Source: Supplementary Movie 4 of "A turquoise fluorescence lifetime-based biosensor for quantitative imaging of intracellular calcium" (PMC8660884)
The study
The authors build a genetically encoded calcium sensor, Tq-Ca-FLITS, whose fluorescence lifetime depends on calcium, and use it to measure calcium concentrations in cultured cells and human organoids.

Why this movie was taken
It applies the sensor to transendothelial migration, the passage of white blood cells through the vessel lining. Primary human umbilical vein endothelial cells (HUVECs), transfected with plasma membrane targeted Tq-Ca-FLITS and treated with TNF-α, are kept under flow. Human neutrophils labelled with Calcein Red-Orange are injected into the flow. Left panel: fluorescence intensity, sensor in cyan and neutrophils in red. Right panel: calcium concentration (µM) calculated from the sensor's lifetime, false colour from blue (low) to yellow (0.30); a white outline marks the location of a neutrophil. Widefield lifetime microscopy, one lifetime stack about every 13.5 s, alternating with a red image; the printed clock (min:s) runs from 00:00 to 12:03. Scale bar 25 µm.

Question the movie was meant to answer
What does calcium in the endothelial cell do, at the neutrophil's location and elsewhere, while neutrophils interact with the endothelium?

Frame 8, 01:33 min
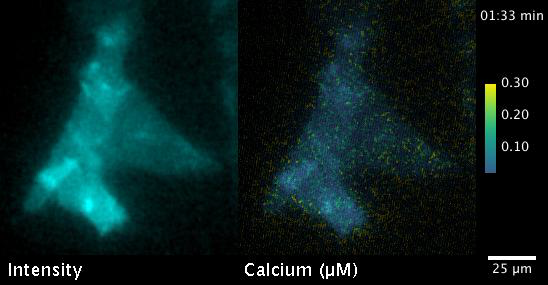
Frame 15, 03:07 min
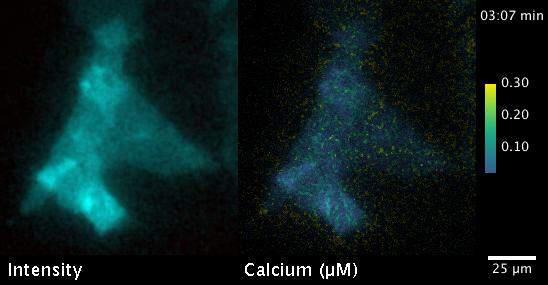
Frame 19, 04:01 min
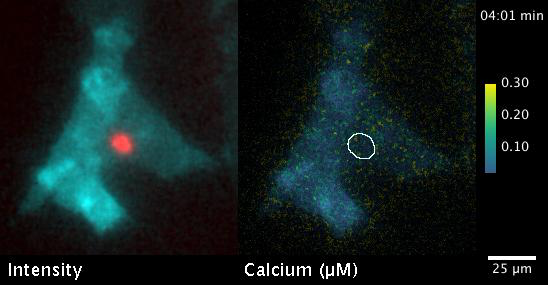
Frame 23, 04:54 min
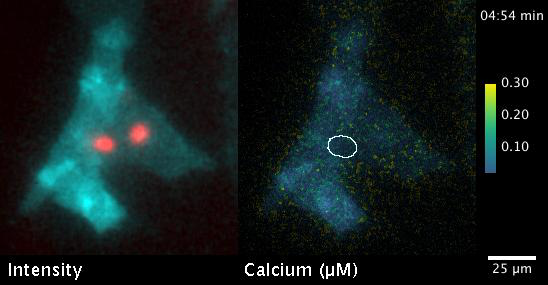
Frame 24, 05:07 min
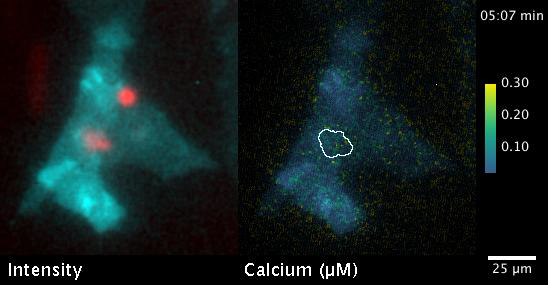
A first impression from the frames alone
The neutrophil stalls where the endothelium was already ruffling minutes before it arrived. Seen: the endothelial cell forms ridges and a compact sensor-rich fold at this site from about 00:26 to 03:34, before any neutrophil is on it. The crawling neutrophil later leaves its earlier course, goes to this site and lingers there from about 06:41 to 10:29. Established: in other endothelia, junctional membrane protrusions and ICAM-1-rich areas can act as preferred sites for leukocyte crossing. Inference: the ruffling site may be a standing hotspot (ICAM-1-rich, soft, or a hidden junction) that attracts or traps the neutrophil, rather than a structure the neutrophil induced. With one neutrophil, coincidence is quite possible.

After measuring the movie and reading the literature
Neutrophil pauses beside, not on, ruffling membrane
In the one event filmed, a patch of a vessel-lining cell ruffled minutes before a neutrophil came, but by the authors' own staging the neutrophil had already crossed elsewhere and then paused next to the patch, no closer than chance could explain.

What cannot be tested comes first: there is one neutrophil event, no depth information, no adhesion or junction label, and no second migration movie. Cause is therefore open.

Two parts of the observation are real. The endothelial cell ruffles before the neutrophil comes: from frame 2 ridges form, split and condense at the left of the arm base, brightening locally 1.57-1.71x while control spots stay near 1. The neutrophil really pauses: 15.5 µm/min falls to a median of 3.0 in frames 32-48, then recovers to 16.5.

The places adjoin rather than coincide. The pause is centred about 6 µm from the patch edge with 2% overlap. Random footprints on the same cell touch the patch in 15-18% of placements and lie as close in 11-18%. Prior ruffling in the pause footprint was ordinary (p=0.23-0.57); widening by 4 µm brings p to 0.10-0.32. Every distance test leans towards the reader, none convincingly. The turn at frame 28 does not aim at the patch: the heading is 23-29 degrees off.

The stage of migration matters more. Fig. 5c-d follows this same neutrophil and places diapedesis at about 5.2-5.4 min; the pause, from about 6:41, is post-diapedesis. Staging was manual. The movie is compatible: the round saturated cell of frames 19-23 turns dimmer and larger from frame 24, although roundness partly returns during the pause. The crossing outlines lie 17-18 µm from the patch at the main cut, 12-29 µm over all cuts, at a spot with ordinary prior ruffling (p=0.46-0.68). So this patch was not the exit in 1 of 1 crossings, on the authors' staging; a ruffle of an unlabelled neighbour cannot be excluded.

Part of the bright fold is a later, neutrophil-linked change. Cyan at the pause spot rises to 1.5-1.67 with the neutrophil and ends at 1.26, in line with Fig. 5d and the authors' cell-shape account. The reader is right that the neighbouring ruffles were not induced by this neutrophil.

Each ingredient is known. Ruffles that precede adhesion and mark exits are in PMC8437435; turning and hindered crawling under HUVECs are in PMC8167051. Only a link between a ruffling patch and a pause after crossing would be new, and it is untested. I commit to coincidental closeness at about 65%, a physical obstacle at about 20%. Many tracks with depth, adhesion labels and pre-arrival ruffle maps would decide.

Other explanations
1. The patch is a crossing hotspot that attracts the neutrophil (the reader's main reading), 0 of 1 crossings at the patch by the authors' staging. For: ruffles precede crossing in PMC8437435. Against: crossing earlier and elsewhere; heading 23-29 degrees off the patch. About 5%. Ruffles of an unlabelled neighbour at the true crossing site cannot be seen.
2. The patch, or adhesions beneath it, blocks or traps a neutrophil already underneath, 1 of 1 pauses adjacent. For: focal adhesions hinder crawling under HUVECs; the outline stops at the patch edge. Against: no adhesion label; proximity p=0.11-0.18. About 20%.
3. The neutrophil makes the structure. Excluded for the ruffles, which precede it; favoured for the added brightness at the stall spot, which rises with arrival and falls after and which the authors ascribe to cell shape. It also leaves part of the reader's claim standing: not everything there was induced.
4. Hidden junction or overlap of two labelled cells guiding crossing and pause. A bright-to-dim step runs near x 105-115 at the crossing. Unlabelled, untested; compatible with the best explanation.
5. Drift, bleed-through, bleaching or focus. Drift corrected, control spots near 1, no bleed-through. Under 3% for ruffling and stall; widefield blur limits any 5 µm distance.

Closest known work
PMC8437435 (opened, selected passages; shares authors): in TNF-treated HUVECs under flow, membrane ruffles are present at the diapedesis site before neutrophil adhesion and mark the exit; Rac1/Arp3-dependent. Same: ruffles come first. Differs: there they mark crossing; here crossing is staged 12-29 µm away and only a later pause is nearby.
PMC8167051 (opened, selected passages): neutrophils under HUVECs deform, turn often and have low net displacement; focal adhesions are obstacles and cells with active Tiam1 are avoided. Same: hindered, turning crawling after crossing. Differs: adhesions imaged; no pre-arrival ruffle map in the passages read.
PMC5810271 (opened, selected passages): T cells flatten and slow under endothelium. Different leukocyte.
PMC9827561 (opened, selected passages): hotspots set by ICAM-1 differences between cells, for crossing.
PMC10407253 (abstract opening only): adhered neutrophils trigger hotspots for later ones; does not explain ruffles seen before adhesion.
Left as new: only the untested link between a ruffling patch and a pause after crossing.

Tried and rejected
A first overlay used the wrong panel offset (217 instead of 238 px); its picture is discarded. The offset was then checked by correlating panels (r=0.993, 1 px residual). Three ruffling measures, four pre-arrival windows and three patch cuts were tried: the stall never reaches p<0.10, but the crossing distance changes from 12 to 29 µm with the cut. Brightness does not mark the stall site (p=0.37-0.42). The placement null treats all cell positions as reachable, which is lenient or strict in unknown measure. Movie 3 residual variation p95 0.017 against 0.049 here: display scale, interval and conditions differ, so this is not a proper control. Calcium was not re-measured.

